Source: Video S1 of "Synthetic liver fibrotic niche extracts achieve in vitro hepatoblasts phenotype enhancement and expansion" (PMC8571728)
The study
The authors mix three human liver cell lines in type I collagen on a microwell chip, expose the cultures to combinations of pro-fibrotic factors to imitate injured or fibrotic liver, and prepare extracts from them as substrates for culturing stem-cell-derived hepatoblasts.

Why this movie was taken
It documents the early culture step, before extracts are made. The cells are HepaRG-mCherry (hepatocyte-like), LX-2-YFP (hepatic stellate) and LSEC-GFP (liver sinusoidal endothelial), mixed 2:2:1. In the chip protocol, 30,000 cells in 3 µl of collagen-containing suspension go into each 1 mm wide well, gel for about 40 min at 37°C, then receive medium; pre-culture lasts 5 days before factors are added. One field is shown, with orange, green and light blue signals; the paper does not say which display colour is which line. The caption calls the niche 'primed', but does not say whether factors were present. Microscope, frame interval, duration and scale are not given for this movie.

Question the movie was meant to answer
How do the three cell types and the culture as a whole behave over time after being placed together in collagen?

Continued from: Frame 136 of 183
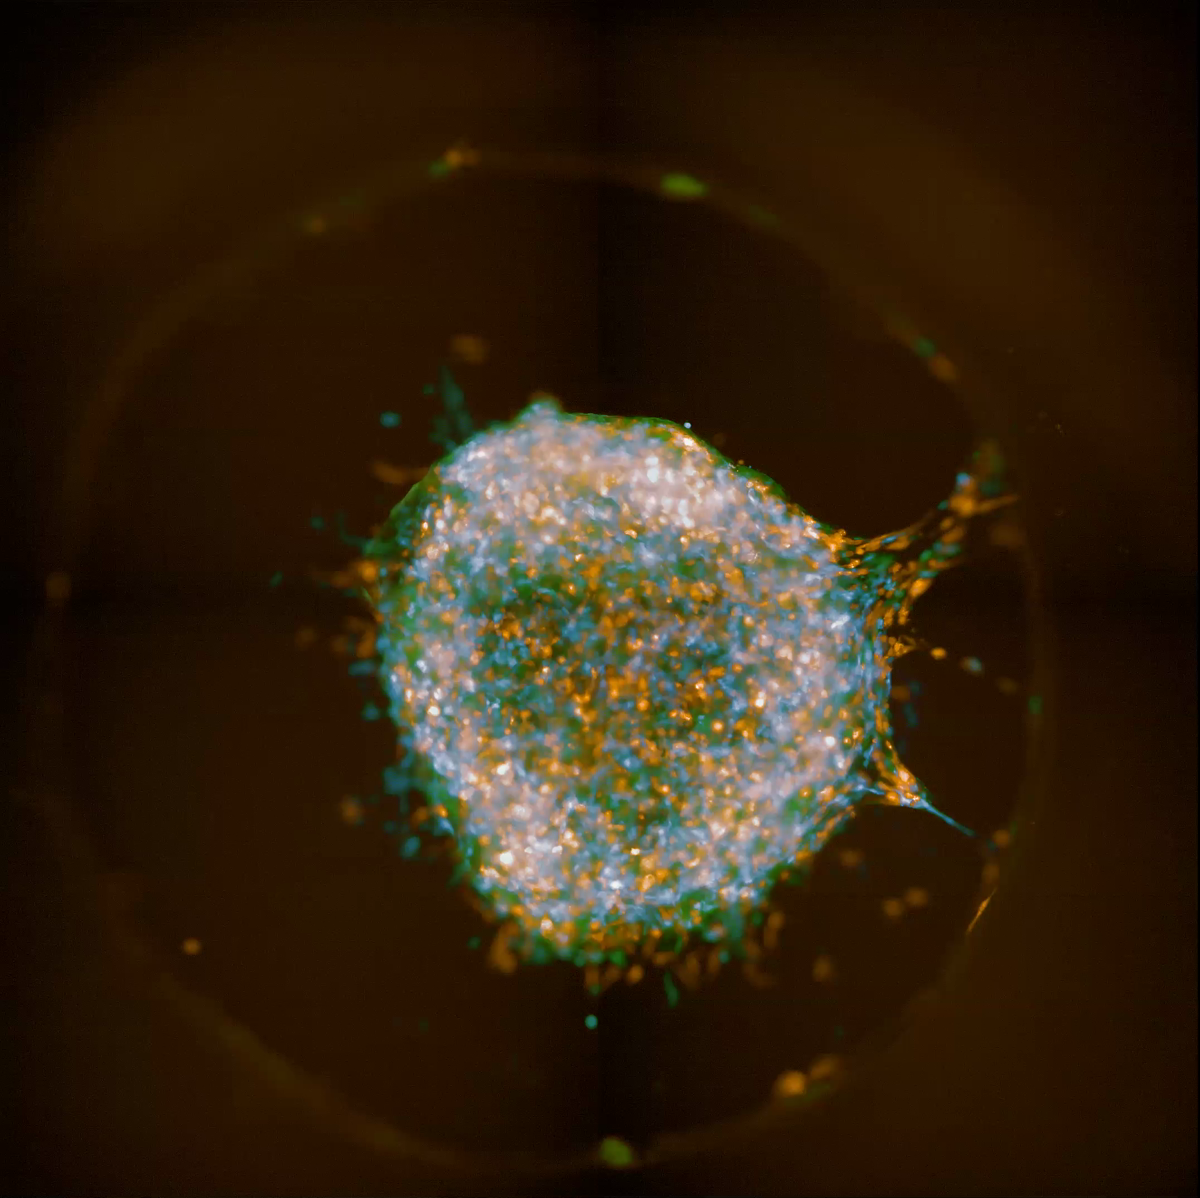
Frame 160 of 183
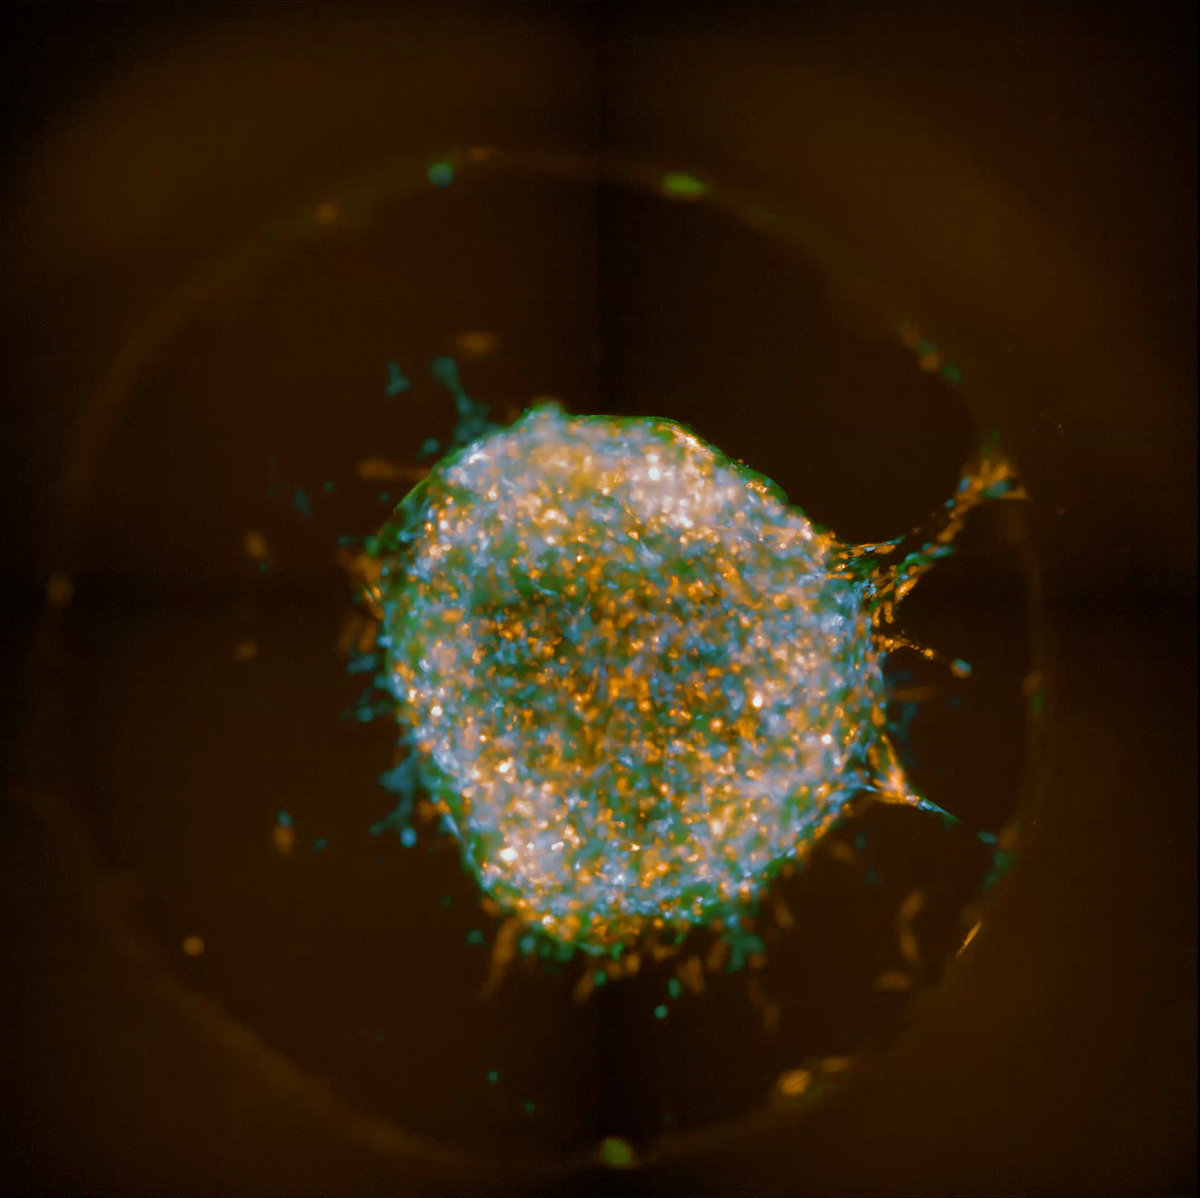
The culture's compaction has nearly stalled, while cells leave it in growing numbers. The body keeps its outline apart from a slight tightening, mainly on its lower side. Around the free side, elongated and branched cells lie farther out, now reaching roughly a tenth of the well's width from the body. At least two labelled populations take part, but most of the new arrivals come from the early spindle population. They move outward, against the gel's contraction, so crawling on the well floor is now better supported than passive carriage.

At the lower cone, the process lengthens until it meets the wall. Its leading part then separates and rounded cells of the same label lie beside the wall, leaving a shorter tip. This supports a cell migrating across, probably with leftover collagen as its track.

The upper cord still holds, but its middle becomes sparser while cells gather in a splayed foot at the wall, perhaps by migrating along it. A beaded row also projects from the concave edge toward an outlying cell.

Inside the body, the same spindle population keeps fading: its core signal drops by about another fifth while another label there holds steady and emigrants stay bright. Selective loss in the core is therefore likelier than bleaching, though death, reporter loss and departure cannot be separated.

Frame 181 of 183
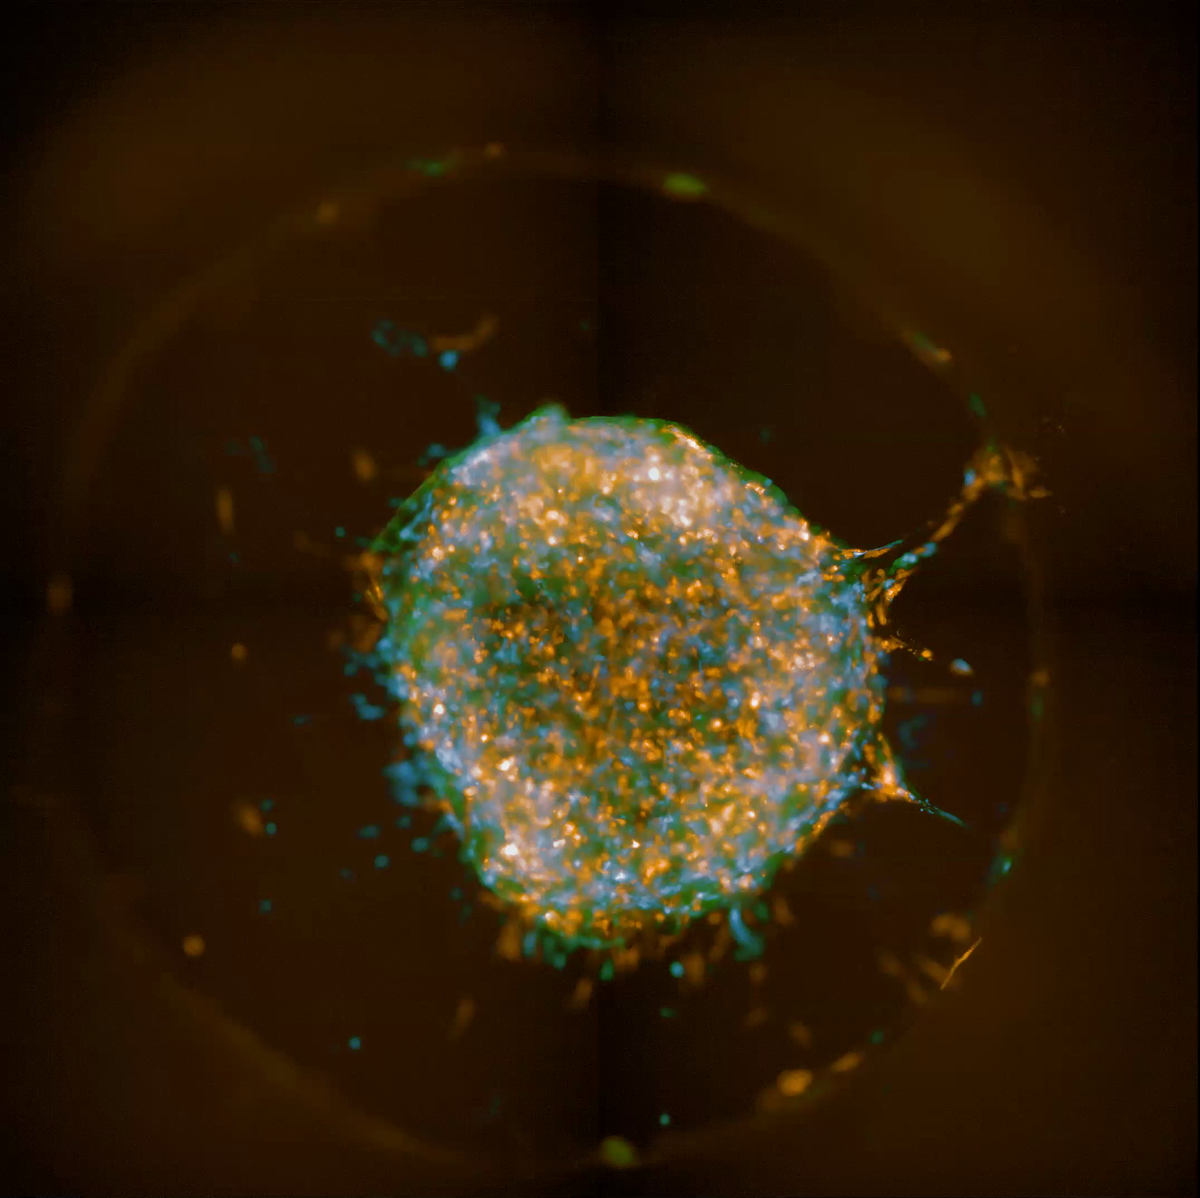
The culture has settled into a nearly fixed, rounded microtissue, and its remaining activity is cells leaving it and a changing core. The body keeps its outline even as the upper cord thins to a sparse file of elongated cells, so that cord is probably no longer an important mechanical hold, as I had implied. Packed matrix or floor adhesion more likely sets the body's shape. At the cord's wall end, cells spread along and slightly past the rim, consistent with migration onto the wall.

On the upper free side, a branched group separates from the body and leaves a short stub behind, while spindle cells appear farther out, some now more than a tenth of the well's width away. Such separation favours true emigration over extended processes. Small round cells or fragments also scatter below, and these could be shed rather than crawling. The beaded row is now a chain of small bright fragments that never bridged, perhaps remnants of a retracted or dying cell, whereas the lower cone keeps its thin process.

The labels remain intermingled, but the core's make-up has changed: the early spindle population loses about another quarter of its signal there, while its emigrants stay bright and their number grows. Compaction into one tissue did not require wholesale sorting, yet the lines do not fare alike once packed.

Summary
The culture works as a contractile tissue: cells grip type I collagen and probably pull through actomyosin, with LX-2 the leading candidate, since a rat stellate line contracts collagen gels (PMC2410241). At frame 1, the three lines are dispersed across most of the well. By frame 25, the shared gel has left much of the wall, gained a taut free border and concentrated cells around its margin. By frame 41 it spans roughly half the well's width, held by a fringe on one wall. Compaction then slows. The fringe cells elongate by frame 64, the lower tip rounds up by frame 88, and a strand from the fringe's lower end releases from the wall by frame 112. The body then covers about 30% of the well's area and shrinks only by a further tenth, probably because its matrix and cells are packed, although floor adhesion could also resist. From about frame 113 to 181, single cells increasingly appear outside it, and one label fades in its core. Each picture is held for eight frames, so the standstills at 17–23 and 25–30 are repeats. Contraction per picture peaks at 17–25, but the real time between pictures is not given.

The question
The movie partly answers the question. It clearly shows the whole culture's behaviour: mixed cells and collagen draw together into one rounded microtissue (frames 1, 25, 41 and 112), then cells disperse around it (113–181). Neighbouring cells with different labels move together, supporting transport by shared matrix, and the three labels remain intermingled without wholesale sorting, although they diverge late: one emigrates most and fades in the core, and another forms a sheet along part of the border. The separate role of each line stays unresolved, because the labels cannot be assigned and deep cells are blurred. Collagen itself is unseen, so its contraction is inferred from cell movement. The movie also cannot show whether LX-2 drives contraction, whether fibrotic factors matter, or whether this reproduces fibrosis.

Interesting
1. Cells disperse after compaction nearly stops (113–181), and most of the newly visible ones carry one label. They may be migrating onto the well floor once tension and crowding change. I am fairly sure of emigration for the elongated cells, less so for round ones, which may be shed. Track cells in confocal stacks with a nuclear marker and a death dye, with and without a migration inhibitor.

2. Fringe cells elongate before their attachments fail (64–112). Their spreading may load the adhesions that later release. The order is clear; causation is a guess. Inhibit myosin II locally, or cut single strands by laser and measure recoil.

3. One label loses about half its signal in the body's core between 105 and 181, but only about a tenth at the rim, while a second label in the core holds steady and emigrants with the fading label stay bright. Whole-field bleaching or display scaling does not explain this, and cells of the second label stay in place, so it is not ordinary sorting. Cells seen outside carry only a few percent of the lost signal. Selective death, reporter loss, or movement out of view remain possible; oxygen supply to a spheroid's centre is critical in other cultures (PMC6627619). I am sure of the loss, not its cause. Section fixed bodies, stain line-specific, hypoxia and death markers, and count cells by depth.

